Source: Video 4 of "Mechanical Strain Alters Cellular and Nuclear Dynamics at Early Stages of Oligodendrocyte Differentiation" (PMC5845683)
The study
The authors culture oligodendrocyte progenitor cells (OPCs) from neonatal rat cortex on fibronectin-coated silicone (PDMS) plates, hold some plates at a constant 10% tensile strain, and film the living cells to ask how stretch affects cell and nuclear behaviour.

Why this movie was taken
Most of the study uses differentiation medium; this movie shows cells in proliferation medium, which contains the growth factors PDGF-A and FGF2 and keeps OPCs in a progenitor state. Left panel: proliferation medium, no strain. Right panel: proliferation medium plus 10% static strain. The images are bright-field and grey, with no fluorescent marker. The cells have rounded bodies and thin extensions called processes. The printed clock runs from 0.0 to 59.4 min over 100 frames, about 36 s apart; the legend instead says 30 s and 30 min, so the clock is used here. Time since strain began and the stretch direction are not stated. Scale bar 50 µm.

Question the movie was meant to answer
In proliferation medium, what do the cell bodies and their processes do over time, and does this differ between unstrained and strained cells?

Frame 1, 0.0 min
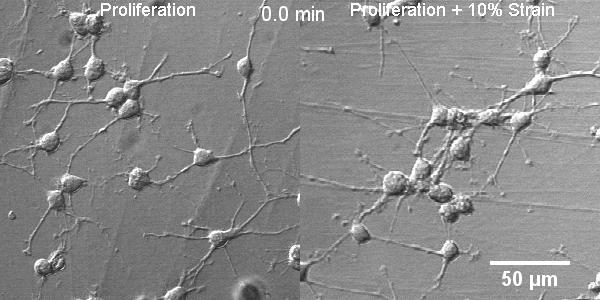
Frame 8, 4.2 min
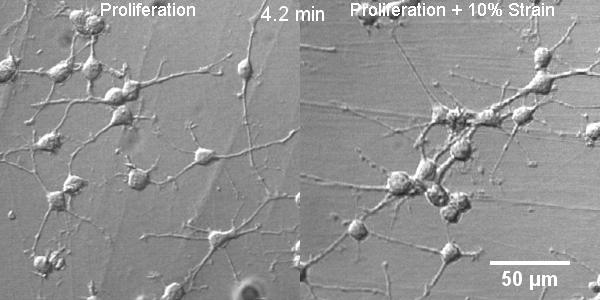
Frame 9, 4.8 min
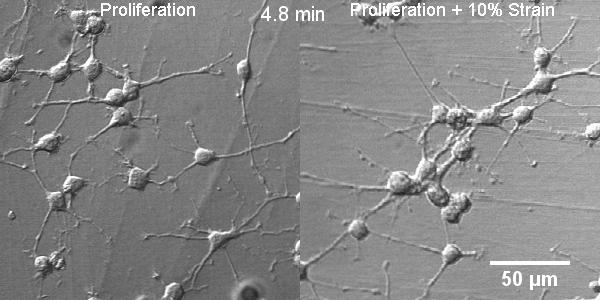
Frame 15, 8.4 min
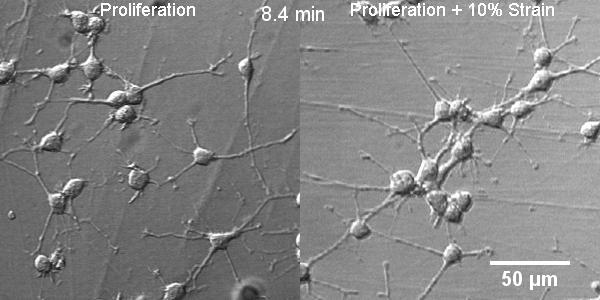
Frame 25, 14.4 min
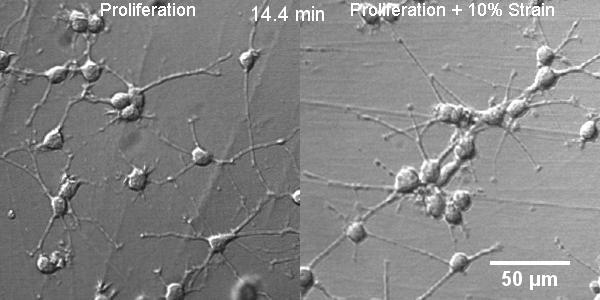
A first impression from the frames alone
Strained bodies may shift as a connected group, not independently. Comparing the first and last frames, several linked bodies on the cluster's left and lower side (large round cell, lower-left neighbour, cell beyond it, lowest cell) share a displacement component of very roughly 10 µm toward the chain's upper-right side. The cells at the chain's upper-right end hardly move. The larger median shift in the strained panel (about 10 versus 4 µm) could therefore partly be one network contracting or sliding, not a dozen cells each migrating faster. The oval cell does not fit, so coherence is only partial. Possible causes are actomyosin tension summed through links, or local substrate creep under sustained strain. Positions were read by eye from contact sheets.

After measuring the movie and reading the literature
Stretched brain cells shift locally, not together
In one stretched dish, most of the immature myelin-forming cells shifted further in an hour than those in the unstretched panel, with a weak shared drift to one side, but at different times and without the group as a whole shrinking.

The reader saw several joined cell bodies in the strained panel end the hour displaced together toward the upper-right end of a chain, and asked whether one network was contracting or sliding. Two tests that would decide are missing: substrate movement right beside the two lower-left cells could not be measured well, and nothing was cut or inhibited.

Part of the observation is there. Eleven of 14 tracked bodies shift over 5 µm, and 6 of 14 go more than 5 µm to the right against 2 of 14 to the left. The directions are not random (p 0.03). The two upper-right cells move only about 2.5 µm. Fixed marks drift under 2 µm where they can be read.

The claimed direction is weaker. Eight of 14 bodies move toward the upper-right end by more than 2 µm and 3 of 14 away. The lower-left neighbour goes 13 µm down the image.

Contraction of the whole does not show. Thirteen of 18 linked pairs get shorter, which favours the reader, but unlinked neighbours do not differ from them (p 0.78), and the spread of the 11 full tracks stays at 51-52 µm. The rightward shifts also come at different times, from 11 to 46 minutes. A synthetic 10 µm slide of seven bodies would have been seen in the projection; a smaller or slower one might not.

Linked pairs correlate slightly more than unlinked ones on 3-minute steps (0.14 against -0.03, p 0.009), fading at 12 minutes. The largest values are in touching bodies, not in the lower-left and lowest cells joined by processes, and part is patch overlap. Weak local coupling therefore remains open; one moving network is not supported.

I looked at two contact events. In one, a process meets the lower-left neighbour's process at about frames 37-39 and the cell turns right at about 45-49, but it was already moving down. In the other, the lowest cell was already rising before the tethers arrived. Pulling is untested.

About 10 µm an hour in starts and stops is ordinary for these progenitors (PMC3648797). The unstrained panel moved less (median 1.9-2.4 µm, 1-2 of 12 over 5 µm), but with one field each, strain cannot be credited. The paper says proliferation-medium cells moved under 5 µm, which this field does not fit, and it reports no linked movement. No other movie shows this condition.

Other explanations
1. One network contracting or sliding to the upper-right (reader), about 15%. For: 8 of 14 project that way by over 2 µm; 13 of 18 links shorten; N and O static. Against: 3 of 14 go away; group size unchanged; links no shorter than unlinked neighbours (p 0.78); timing spread over 35 min. A synthetic 10 µm slide of 7 bodies moves mean projection from -2.3 to +7.5 µm, so one that size is excluded for those 7, but moves pair correlation only from 0.05 to 0.12, so that test cannot exclude slow or smaller sliding.
2. Local adhesion groups moving as pairs (A-B, K-M) or small knots compacting (E-M -8.3, C-K -17.0, H-I -7.6 µm), about 15%. For: these shortenings. Against: L-M +6.9, B-K +10.6, A-C +6.5; A-B correlation drops with small patches; K and M tracks are poor.
3. Substrate creep or drift as the main cause, about 5%. Against: measured marks under 2 µm, N and O static. For: up to about 2.5 µm not excluded beside C and D.
4. Strain causes the larger motion: cannot be judged from one field per condition with different clustering.
5. Tracking error: identity is unsafe for F and J, but A, C and E are sound.

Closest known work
PMC3648797 (opened in passages) is nearest: single OPCs move in starts and stops at about 10 µm/h. Same: size and style of soma movement. Different: no stretch, no linked cells. Left as new: only an unexplained rightward bias in one field.
PMC8766310 (opened in passages): review of OPC contact-mediated repulsion. Same: contact alters direction. Different: here cells stay clustered.
PMC13542502 (opened in passages): OPCs speed up in contact with neuroblasts. Different: heterotypic, in tissue or 3D.
PMC5845683 (source, opened): see above. Searches on tension, adhesion, stretch and traction gave no direct match in titles and openings.

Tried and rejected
My first draft said C was nearly still until frame 46 and that E gained tethers before rising; the position table and closer frames contradict both. It also said there was no contraction from a few distances; all 18 links show 13 shortening, so the claim is now only that the group does not shrink and links do not differ from unlinked neighbours. It omitted the direction bias (p 0.03).
Block matching failed where cells move. Automatic tracks failed for K and were unsafe for F; K, M and L were re-anchored by hand. A blurred blob failed as an unstrained fixed mark; the median is 1.9-2.4 µm whichever correction is used. Movie 2 correlation at 20-40 px discounted because blocks overlap.

